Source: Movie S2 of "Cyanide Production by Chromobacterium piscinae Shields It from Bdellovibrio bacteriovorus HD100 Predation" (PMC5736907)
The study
The authors work with Bdellovibrio bacteriovorus HD100, a small swimming bacterium that attacks other Gram-negative bacteria and grows inside their periplasm. They ask whether compounds made by other bacteria affect this predator, testing violacein and cyanide on free-swimming (attack-phase) cells and on predators already inside prey.

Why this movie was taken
It is the treated half of a pair. Here attack-phase predator cells are in HEPES buffer containing 200 µM cyanide, added as potassium cyanide (KCN); the companion movie shows them in HEPES buffer without cyanide. It is a single greyscale panel with black side borders and no colour marker; the imaging method is not stated for this movie. The paper does not say what the individual dark and pale spots or the larger blurred patches are. The clock at lower left, apparently minutes:seconds.milliseconds, runs from 0 to about 12.3 s. Scale bar 20 µm.

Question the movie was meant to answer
How do the predator cells move, if at all, when cyanide is present in the buffer?

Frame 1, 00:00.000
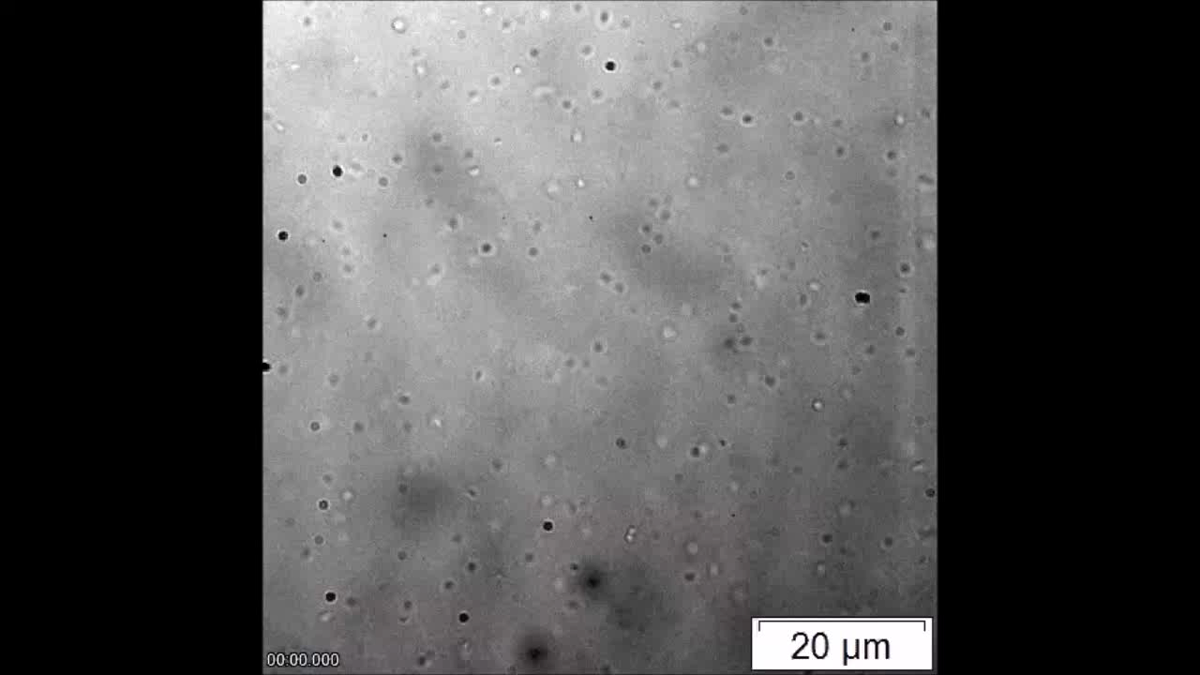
Attack-phase *Bdellovibrio bacteriovorus* are small predators that do not divide outside prey and must find a Gram-negative host before their reserves run out. From other work, each carries a single sheathed polar flagellum [PMC2791853]; its ion-driven motor probably depends on the proton motive force that respiration maintains. In the untreated companion movie many cells run along smooth, curved paths, mostly at about 10-30 µm/s, so an active cell would cross this roughly 80 µm field in several seconds. With no nutrients in the HEPES buffer, the cells must fuel this from internal stores.

Cyanide binds the haem of sensitive terminal oxidases and blocks electron flow to oxygen. The movie therefore probes whether 200 µM leaves the predators enough energy to swim, with loss of proton motive force the likely route to any failure.

At time zero the predators are probably the many separate, roughly micrometre-sized spots scattered through the liquid, dark or pale perhaps according to their depth. They show no obvious mass clumping. The blackest sharp specks and the broad blurs lie in the same places in the companion movie, so they belong to the optics and not to the sample. Most spots are compact rather than streaked, but without the exposure time that does not establish immobility. One frame cannot separate swimming, Brownian jiggling and drift, nor show whether cells are alive.

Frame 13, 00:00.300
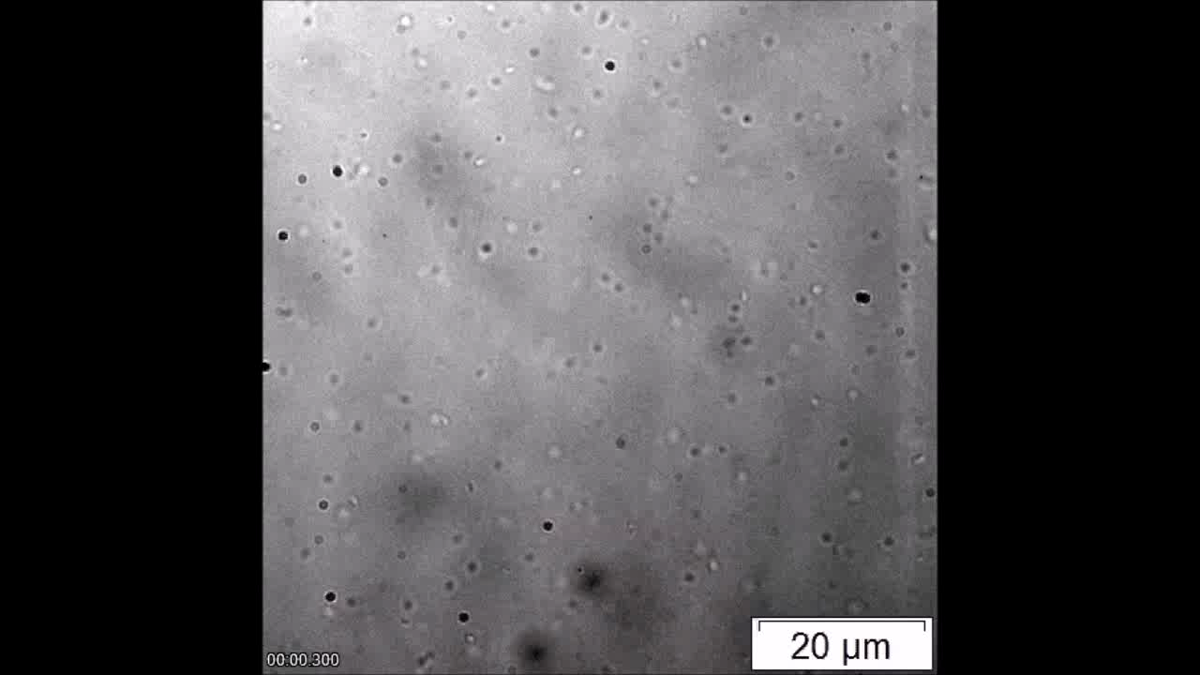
Most predators do not swim over these 0.3 s. A cell running at 10-30 µm/s would have travelled about 3-9 µm, yet nearly all the mobile spots shift only about 1-2 µm. Several move in roughly the same direction, up and to the right, which suits slow liquid drift with Brownian jiggling on top better than independently steered flagellar runs. A paired pale spot fades almost in place, probably by tilting or sinking out of focus.

One cell is different. Near the left edge a dark cell glides about 3 µm down and to the left, against the drift, and ends beside a stationary dark spot. That is roughly 10 µm/s, farther than Brownian motion usually carries such a body, so its flagellum probably still turns. A pale cell at lower right also goes about 3 µm, but along the drift, where faster liquid could help.

The stillness of the rest is what lost flagellar rotation would look like, perhaps because cyanide has stopped respiration, but the frames cannot show motor state or viability.

Many dark spots barely move, less than a free micrometre-sized cell should jiggle, so some are probably surface-attached cells or debris. The blackest specks and the blurs stay fixed too and belong to the optics. So the moving spots are the more informative candidate predators.

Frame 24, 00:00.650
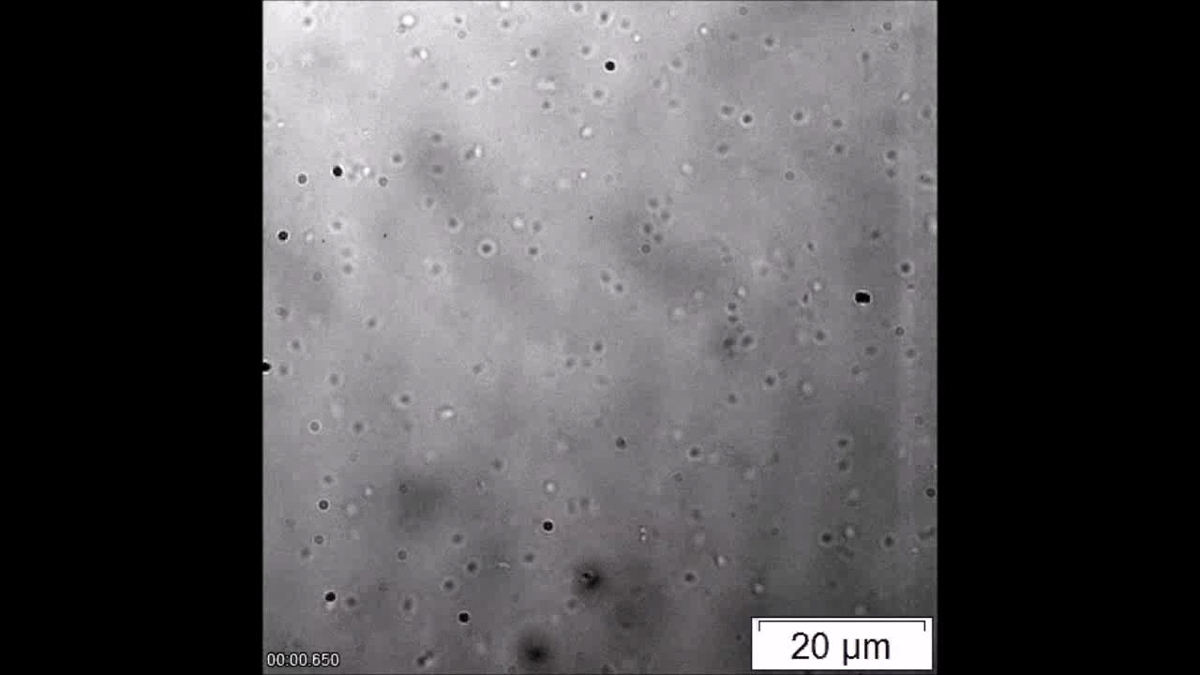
Most predators still drift passively. The pale candidate cells share a rightward, often slightly upward shift, ending about 1 µm away in 0.35 s, of which the common drift supplies about 2 µm/s and Brownian scatter the rest. Independently steered flagellar runs should not share a heading and pace like this, so slow flow carrying free cells explains it better. Within this drift, one bright pair closes into a single elongated spot, probably as a short body turns in the liquid or two cells overlap in projection; neither requires a motor.

The exception near the left edge is now clear. The dark cell that had come up to a stationary dark spot does not stay: it slides past and travels about 4 µm downward along a smooth, gently curving path, across and against the drift, at roughly 11 µm/s. Every intermediate position is visible, so this is one cell and not a new one coming into focus. Brownian motion would rarely add more than 1-2 µm in this time and would not hold a course. The simplest cause is a powered run, at the slow end of what untreated cells do in the companion movie, so cyanide has not silenced every motor. The stationary dark spots still look surface-attached.

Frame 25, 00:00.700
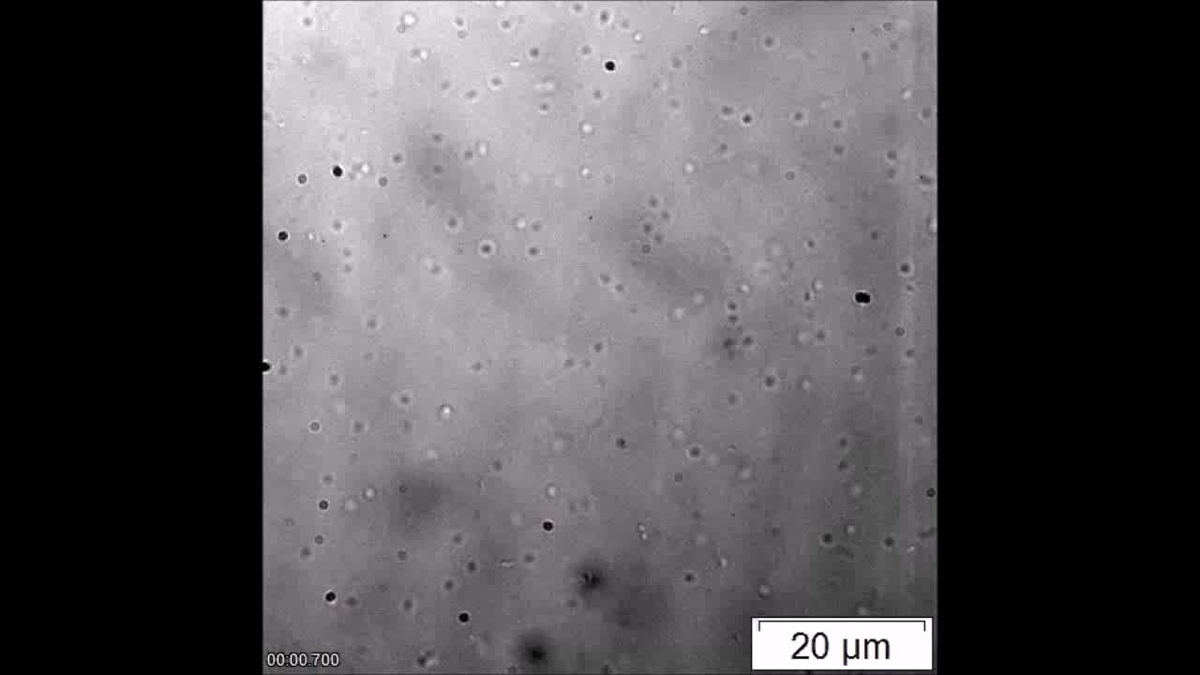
Most predators show no distinct swimming. Runs like those in the untreated companion would add only about 0.5-1.5 µm in 0.05 s, so this step is too short to exclude slow swimming by itself. The pale candidate cells I can follow shift about 0.3-0.8 µm, in mixed directions. The slow drift noted earlier would carry them only about 0.1 µm, so thermal jostling probably supplies most of each step, as expected for such small bodies over so short a time.

A pale cell in the upper left moves about 0.6 µm away from a dark neighbour that stays put, which fits a free cell passing a surface-attached one. Near the left edge, the dark cell that has been running downward moves another 0.7-0.8 µm on the same heading, against the upward part of the drift. Taken alone a step that size could be Brownian, but it continues a smooth course already several micrometres long, so a flagellum is probably still turning there despite cyanide.

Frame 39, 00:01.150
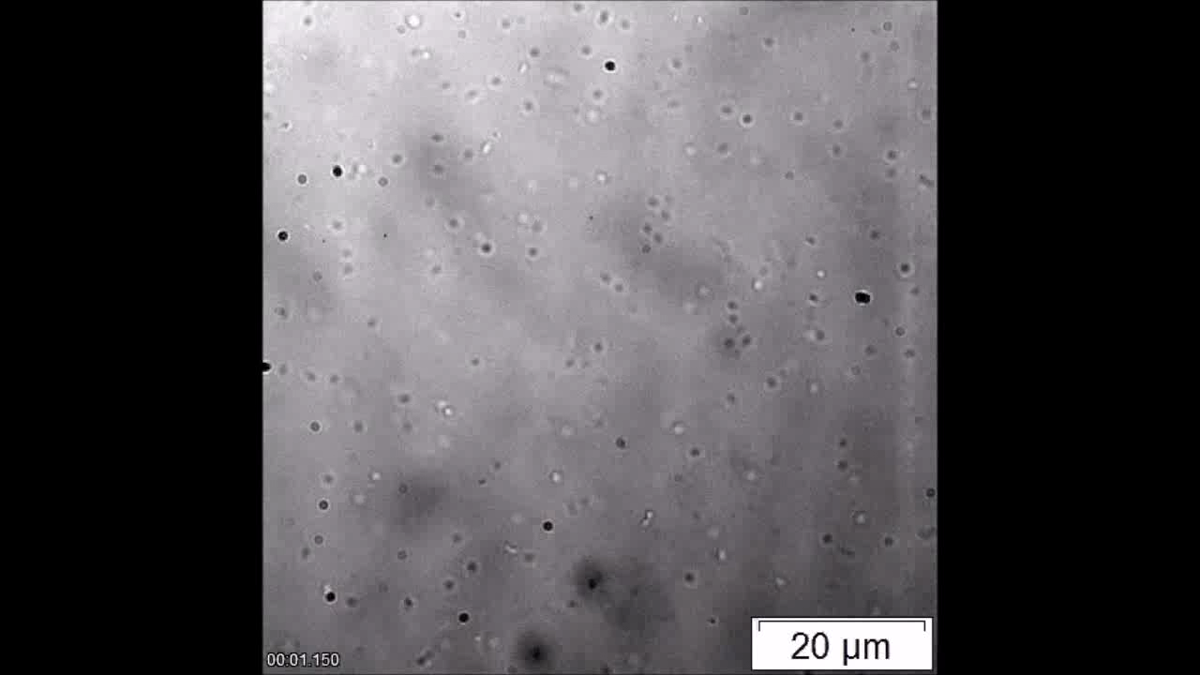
Most predators are still carried and jostled rather than swimming. Over 0.45 s, pale candidate cells typically end about 1-2 µm away, up and to the right. The shared part is about 2 µm/s, the same slow drift as before, so liquid flow plus Brownian scatter remains the simplest cause.

Two dark cells do not fit this. The one near the left edge covers another 3 µm or so, still downward but now bending to the right. Low down, beside the broad blurs, a second dark cell appears partway through the interval and heads leftward, against the drift, at close to 9 µm/s. Both hold smooth courses while fixed spots and drifting neighbours around them do not share the motion, so weak flagellar thrust probably persists in a few cells.

In the upper left, a pale cell moves only about 0.6 µm while its outline changes from upright to tilted and elongated. This is probably a short rod turning in the liquid, which thermal torque alone can do.

One dark spot in the upper part steps gradually leftward by nearly 2 µm; flow at another depth, an unusually large Brownian excursion or weak propulsion could each explain it. Most dark spots remain fixed. In the majority little thrust is evident, as expected if cyanide has lowered the proton motive force, though the frames cannot show that cause.

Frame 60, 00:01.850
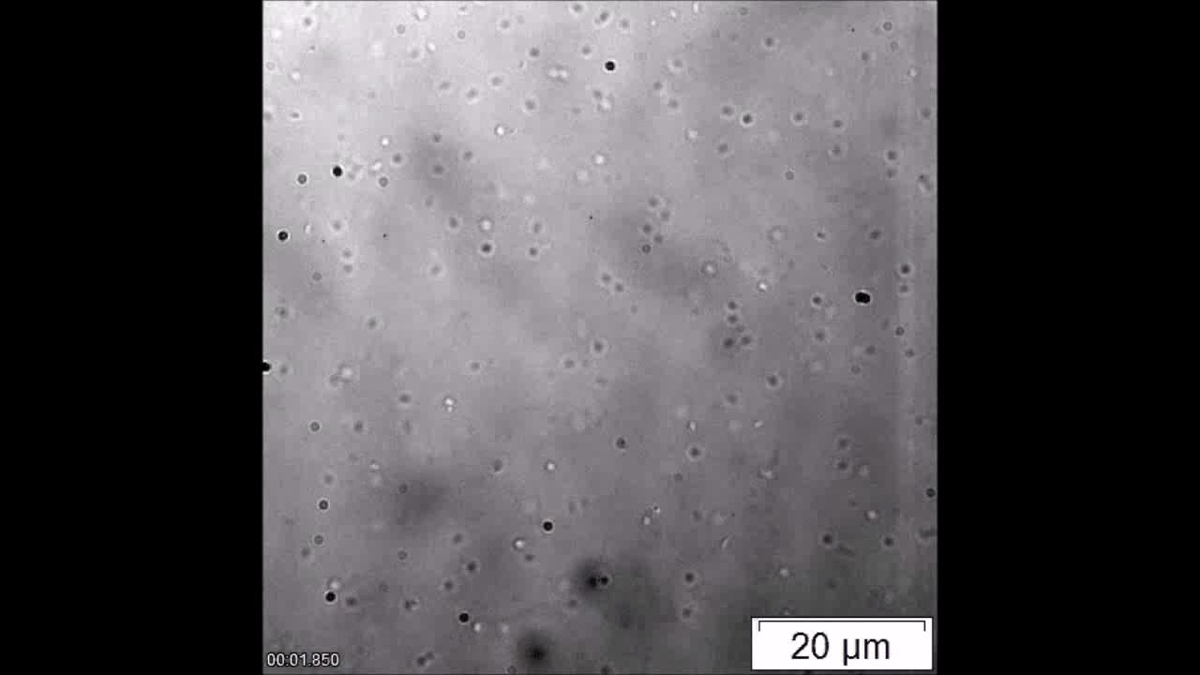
The predators still go mostly where the liquid carries them. Over 0.7 s, many pale candidate cells end only about 1-3 µm away, usually upward or up and to the right, so the slow drift persists. An untreated runner would probably have covered 7-20 µm, yet no traceable cell does.

A short rod in the upper left travels nearly 3 µm while alternating between elongated and compact outlines, which fits a body tumbling in three dimensions under thermal torque rather than holding a swimming axis.

Near the left edge, the running dark cell completes its curve, moving nearly 3 µm in 0.25 s to meet a neighbour that barely shifts. A pale spot then replaces the overlap and ends slightly farther right, slowly. If this is one cell changing depth, contrast alone cannot separate free from attached cells. Its course of well over a second, first down against the drift and then round to the right, needs thrust; after the meeting, drift alone would suffice.

The second dark runner, low down, goes about 2.5-3 µm leftward in the first half of the interval, then nearly stops. Slow, interrupted runs suggest that a few motors keep some power in cyanide.

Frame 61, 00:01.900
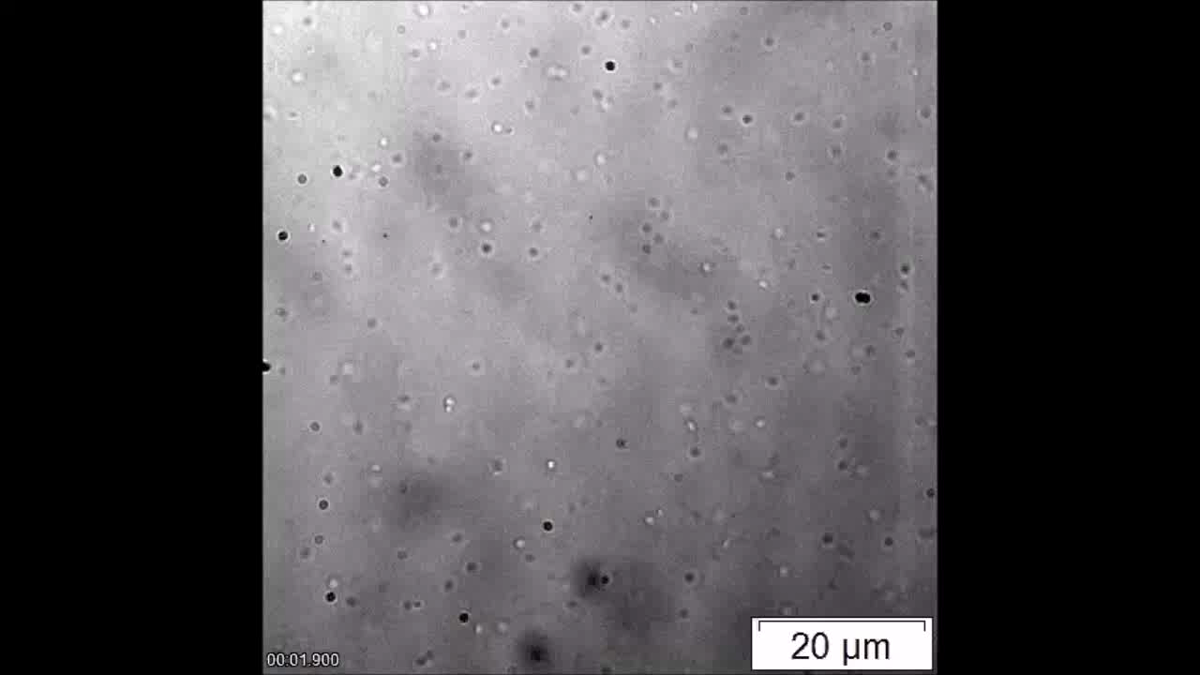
Most predators are again jostled by the liquid rather than visibly propelled. In 0.05 s, the pale candidate cells I can follow shift by about 0.2-0.6 µm, whereas untreated runners in the companion would advance about 0.5-1.5 µm. Directions are mixed: a pale cell in the upper left moves about 0.5 µm up and left, while a close pair in the lower right shifts about 0.5 µm rightward. The shared drift should contribute only about 0.1 µm, so thermal motion probably supplies much of each step.

In the lower right, a cell that looked like a slanted rod becomes a small compact spot almost in place, perhaps by tipping toward the optical axis or leaving focus. Thermal torque could turn a body this short that far, but compression redraws the whole image at this step and alters even fixed spots, so the change is weak evidence for turning.

The result fits weak or absent thrust under cyanide in most cells, but one short step cannot exclude slow swimming, which a couple of cells have already shown, nor reveal the motors' energy state.

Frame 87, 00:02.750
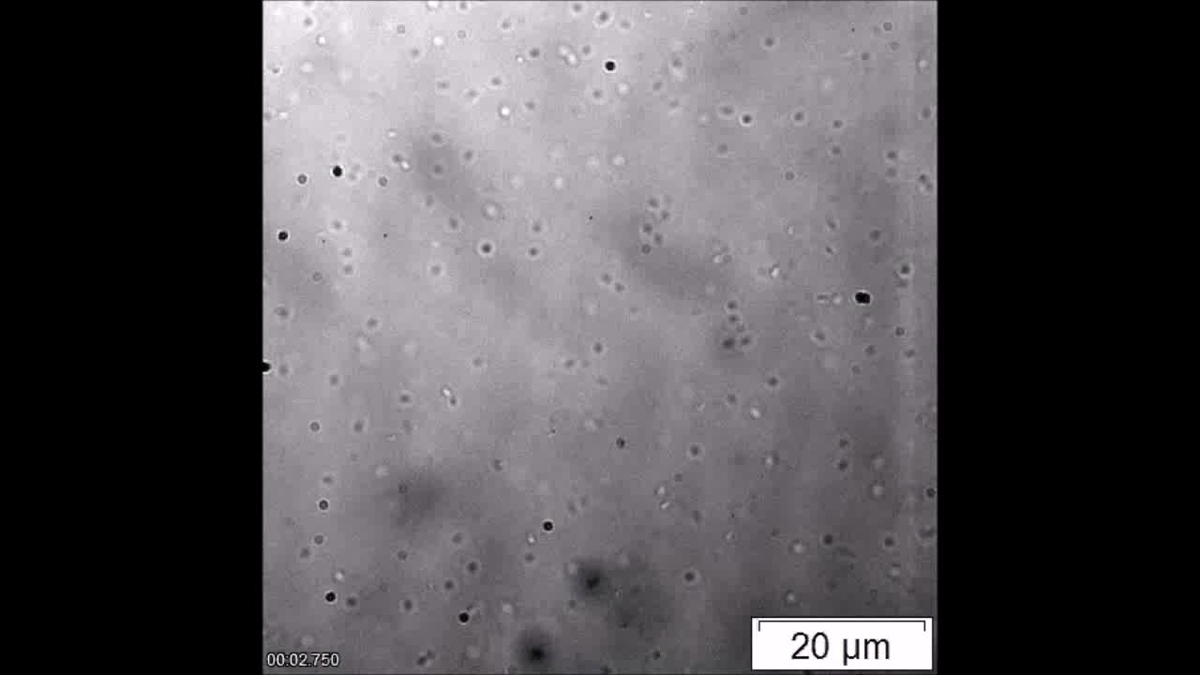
Most predators remain suspended passengers. Over 0.85 s, pale candidate cells across the field end roughly 1.5-2.5 µm away, mostly up and to the right, so the liquid still carries them at about 2 µm/s. An untreated runner would probably have covered ten micrometres or more.

One cell runs the opposite way. The dark cell low in the field that had paused sets off again and travels about 6 µm down and to the left, against the drift, reaching about 9 µm/s in the second half while staying in sharp view. Brownian motion would rarely give more than 2-3 µm here and would not keep a heading, so this cell's flagellum probably still turns, in short bouts separated by a rest.

Among the passengers, the farthest mover in the upper left travels about 3.5 µm rightward, passes over or beside a stationary dark spot and slows as it goes, which Brownian scatter on the drift could explain. Left of centre, a doublet shrinks to a compact spot, then reappears as a slanted pair having moved under 1 µm, probably a short rod or joined pair turning end-on and back.

For most cells the lack of runs fits motors starved of proton motive force by cyanide, though the cause remains inferred and the starvation is not complete in every cell.

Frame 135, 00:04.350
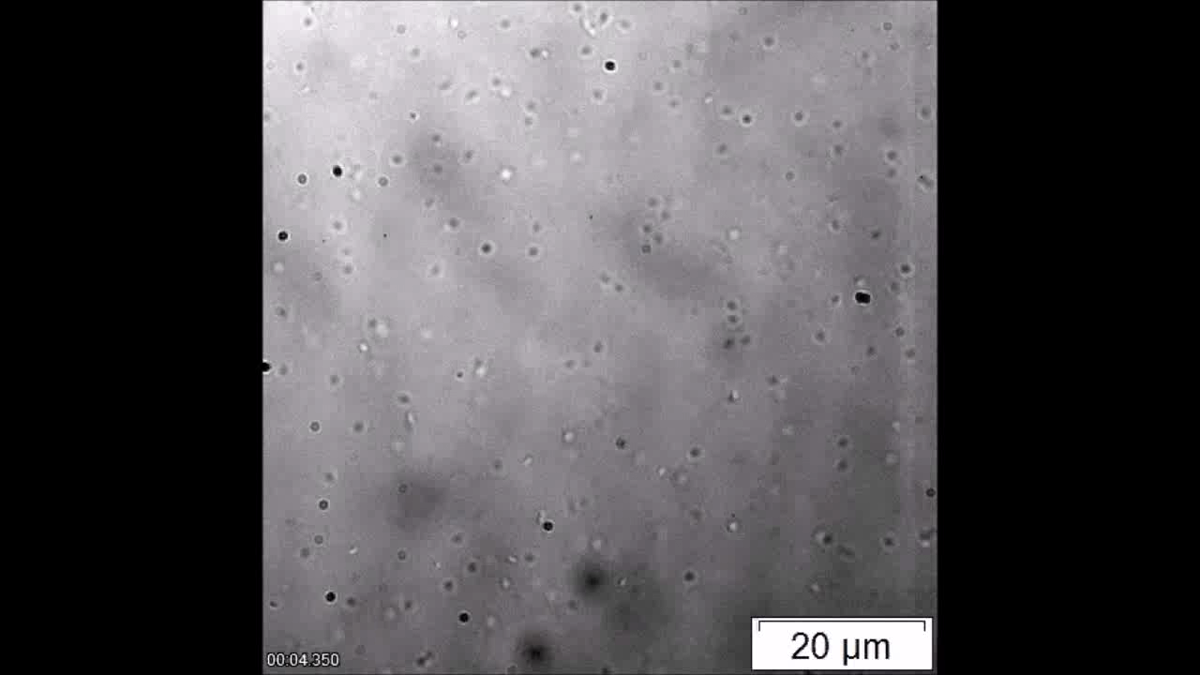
The predators still travel mainly as passengers. Over 1.6 s, when an untreated runner would have covered some 15-45 µm, nearly all the cells I can follow end only about 1-5 µm away. The spread is informative. An elongated cell near the top and a tilting one right of centre each move roughly 4 µm along the usual drift, while a pale cell at lower right climbs little more than 1 µm with reversals. Brownian motion should scatter such bodies by 1-2 µm in this time, and liquid nearer a surface flows more slowly, so no motor is needed. The one dark cell that had been running down and to the left leaves the bottom of the field in the first 0.3 s.

Below centre, a close pale pair turns and separates, probably two independent cells rather than one joined body. A nearby pale cell approaches a black speck and lingers beside it for about half a second; the speck belongs to the optics, so this is overlap in projection and not contact.

After that cell has gone, the sustained lack of clear runs strengthens the case for little flagellar thrust in most cells under cyanide, although cells leaving focus cannot all be followed.

